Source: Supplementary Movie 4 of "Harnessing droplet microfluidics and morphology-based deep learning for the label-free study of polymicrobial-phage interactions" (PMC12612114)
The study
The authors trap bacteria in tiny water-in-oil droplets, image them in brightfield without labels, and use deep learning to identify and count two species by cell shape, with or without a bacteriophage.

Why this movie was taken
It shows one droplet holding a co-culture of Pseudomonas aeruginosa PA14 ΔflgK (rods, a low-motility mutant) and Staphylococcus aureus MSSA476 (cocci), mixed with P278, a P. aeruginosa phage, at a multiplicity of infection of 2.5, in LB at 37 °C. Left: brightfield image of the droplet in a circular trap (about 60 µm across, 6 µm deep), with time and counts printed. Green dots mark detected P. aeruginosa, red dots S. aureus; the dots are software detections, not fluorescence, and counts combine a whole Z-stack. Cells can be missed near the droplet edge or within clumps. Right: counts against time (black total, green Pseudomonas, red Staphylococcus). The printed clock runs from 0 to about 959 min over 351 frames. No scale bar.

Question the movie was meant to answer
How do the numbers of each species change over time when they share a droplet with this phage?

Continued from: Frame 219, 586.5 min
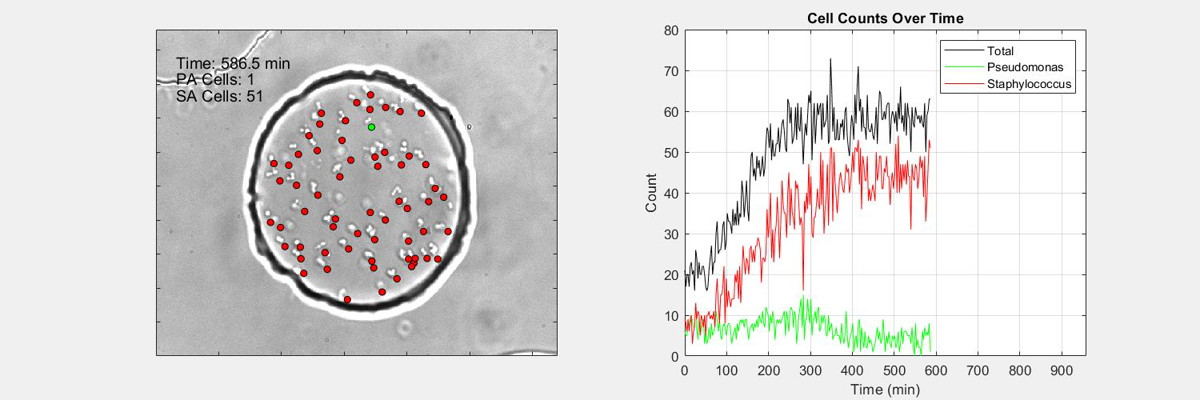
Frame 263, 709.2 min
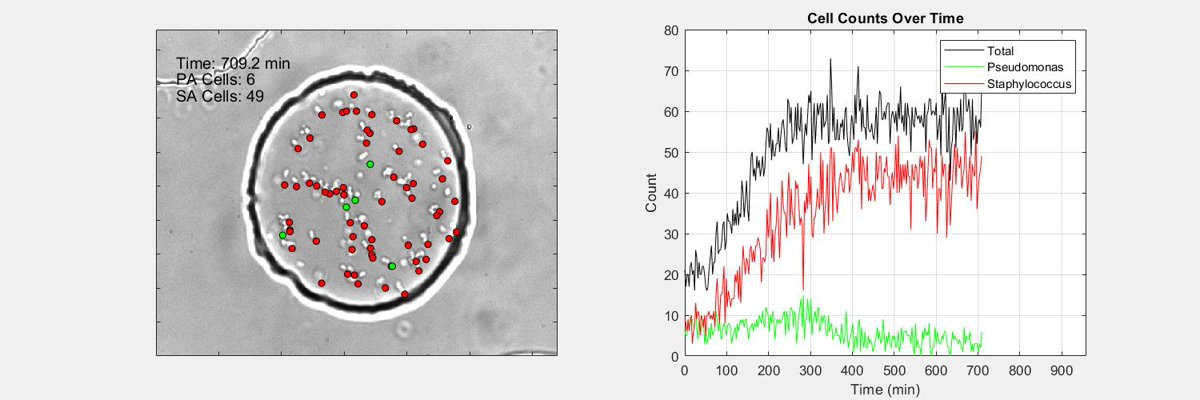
The droplet remains stationary: over two more hours neither species gains or loses cells in a lasting way. *S. aureus* mostly reads 38–52 and the total about 50–65. Near 600–640 min the cocci dip to about 29 and the total to the low 40s, but both rebound within minutes. Because the total falls too, cells were probably missed, not just misassigned; stationary cocci could not die and be replaced so quickly.

*P. aeruginosa* still flickers, now between 0 and 7, and most of the bodies counted are the size and shape of coccal pairs, so they are weak evidence for living rods. No long rods return, so there is no sign of regrowth. In richer cultures, phage-resistant survivors often regrow, but here dense cocci have probably used up the nutrients or oxygen any survivors would need. The absence of rebound therefore does not show that phage killed every susceptible rod or that resistance is absent.

Cocci gather into central groups and, by 709 min, loose rows, but the arrangement keeps changing, so no stable aggregate or biofilm is evident. No burst is visible.

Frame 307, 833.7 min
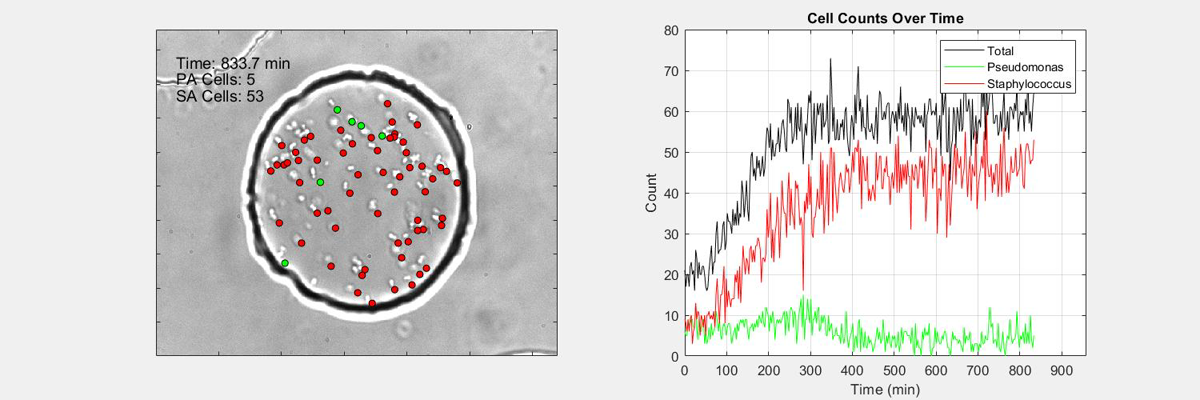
The droplet is still in its stationary state, with *S. aureus* dominant and no lasting change in either species over two more hours. The cocci mostly read 40–53. A spike near 60 around 720 min is gone by 729 min, too quickly for growth and death. They end at 53, and the earlier dips to about 30 have stopped, but the total stays near 50–65, so steadier detection and classification explain this better than renewed division. Pairs and small groups remain intact and keep rearranging, with no sign of mass lysis after many hours without net growth.

*P. aeruginosa* reaches 12 at 729 min, its highest value since the decline, but falls to 2 by 751 min and 0 at 765 min, then spikes again to 9–11 before ending at 5. Swings this fast are not births or deaths. The marked bodies are mostly short and paired like the cocci and no long rods return, so the spikes are best read as coccal pairs briefly classified as rods. A resistant outgrowth would need a lasting rise in recognisable rods. No burst is visible.

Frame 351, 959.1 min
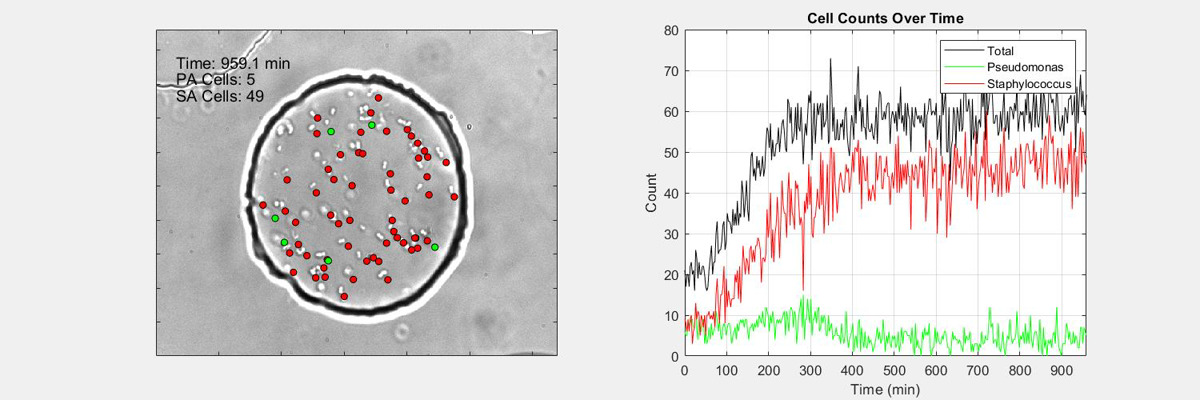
The droplet ends as it has been for hours, a stationary community dominated by *S. aureus*. The cocci mostly read 40–53, with a brief peak near 59 and a low near 36, and close at 49. The total stays around 53–65 apart from brief spikes and dips, so neither renewed division nor mass death is evident. Coccal pairs and small groups still look intact and keep rearranging, consistent with resource-limited but persisting cells.

*P. aeruginosa* reads 0 several times between 854 and 899 min, touches 12 once at 887 min, and ends at 5. Most of the marked bodies are coccus-sized, and no unmistakable rod is visible. The rods therefore did not regrow, and they may be entirely gone; a few short survivors cannot be excluded.

Over 16 hours, *S. aureus* rose about fivefold, while *P. aeruginosa* never really multiplied, holding near 9 marked cells for five hours, then declining after about 320 min and never recovering. That fits phage-restricted *P. aeruginosa* leaving resources to *S. aureus*. The study's companion droplets support this: the rods multiply more than tenfold in about three hours without phage, and rods alone with P278 disappear gradually by about 440 min. However, no burst was visible here, and competition or starvation may have contributed to the final loss.

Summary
Two species share one sealed pool of LB, while P278 preys on only *P. aeruginosa*. For about 70 minutes neither grows measurably: the clock opens at 6 *P. aeruginosa* and 9 *S. aureus*. From 77 min *S. aureus* multiplies, doubling about every 100 minutes, its daughters staying attached in pairs and small groups; it reads 23 at 161 min and mostly over 30 by 246 min. The total levels off near 50–65 from about 250 min, probably because nutrients or oxygen run short. *S. aureus* counts creep up until about 400 min, partly perhaps through better classification, then hold near 40–53 to 959 min.

*P. aeruginosa* never clearly multiplies. About 9 rods are marked throughout the first five hours; the single count of 15, at 283 min, is a classification or detection error. Rods decline from about 320 min, and the last unmistakable long ones are seen near 375 min. The 0–12 cells counted afterwards are mostly bodies the size of coccal pairs, so few or no rods may remain. Lysis by progeny phage is the likely cause, but the frames show no burst, and phage cannot be seen.

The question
Largely answered for the numbers, partly for the cause. *S. aureus* rises about fivefold, from 9 to 49, whereas *P. aeruginosa* stalls and then declines. The final count of 5 overstates the rods, because their shape no longer supports it. Printed counts flicker faster than cells can divide or die and leave out some cells; the marks on the image, which add up to the plotted total, give steadier trends.

This droplet alone cannot show that phage caused the outcome, but the study's other movies make it likely. In a phage-free co-culture droplet *P. aeruginosa* doubled about every 50 minutes, reaching 52 by 193 min. In a droplet of rods alone with P278, at 0.6 phages per rod, the rods rose, held for hours, and fell gradually to about 5 by 440 min. Each is one droplet with a different starting density, so competition or starvation may still contribute to the late loss.

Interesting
The rods stall from the start yet disappear only after more than five hours, although phage is dense enough to meet them within minutes. The rods-only droplet with P278 is similarly slow, so this may be a property of the phage in droplets: slow adsorption, a long latent period, or infected cells that persist without dividing. I am fairly sure of the timing, unsure of the mechanism. Measure adsorption and burst timing, and image faster than the present 2.7 minutes to catch bursts.

Removing the rods' growth did not visibly speed *S. aureus*. It doubles about every 100 minutes here and about every 90 in the phage-free droplet, where rods outnumber it. For the first three hours the species seem to interfere little; any benefit to *S. aureus* would lie in its final yield, which the phage-free movie is too short to show. I have moderate confidence, given one droplet each. Follow matched droplets with and without phage to stationary phase.

Cells called *P. aeruginosa* persist in the count for eight hours, but most look like coccal pairs. I am fairly confident that many are misclassified, less so that no short, starved rods survive. Use a fluorescent *P. aeruginosa* strain, and test for survivors and for coccal viability with plating and a viability dye.

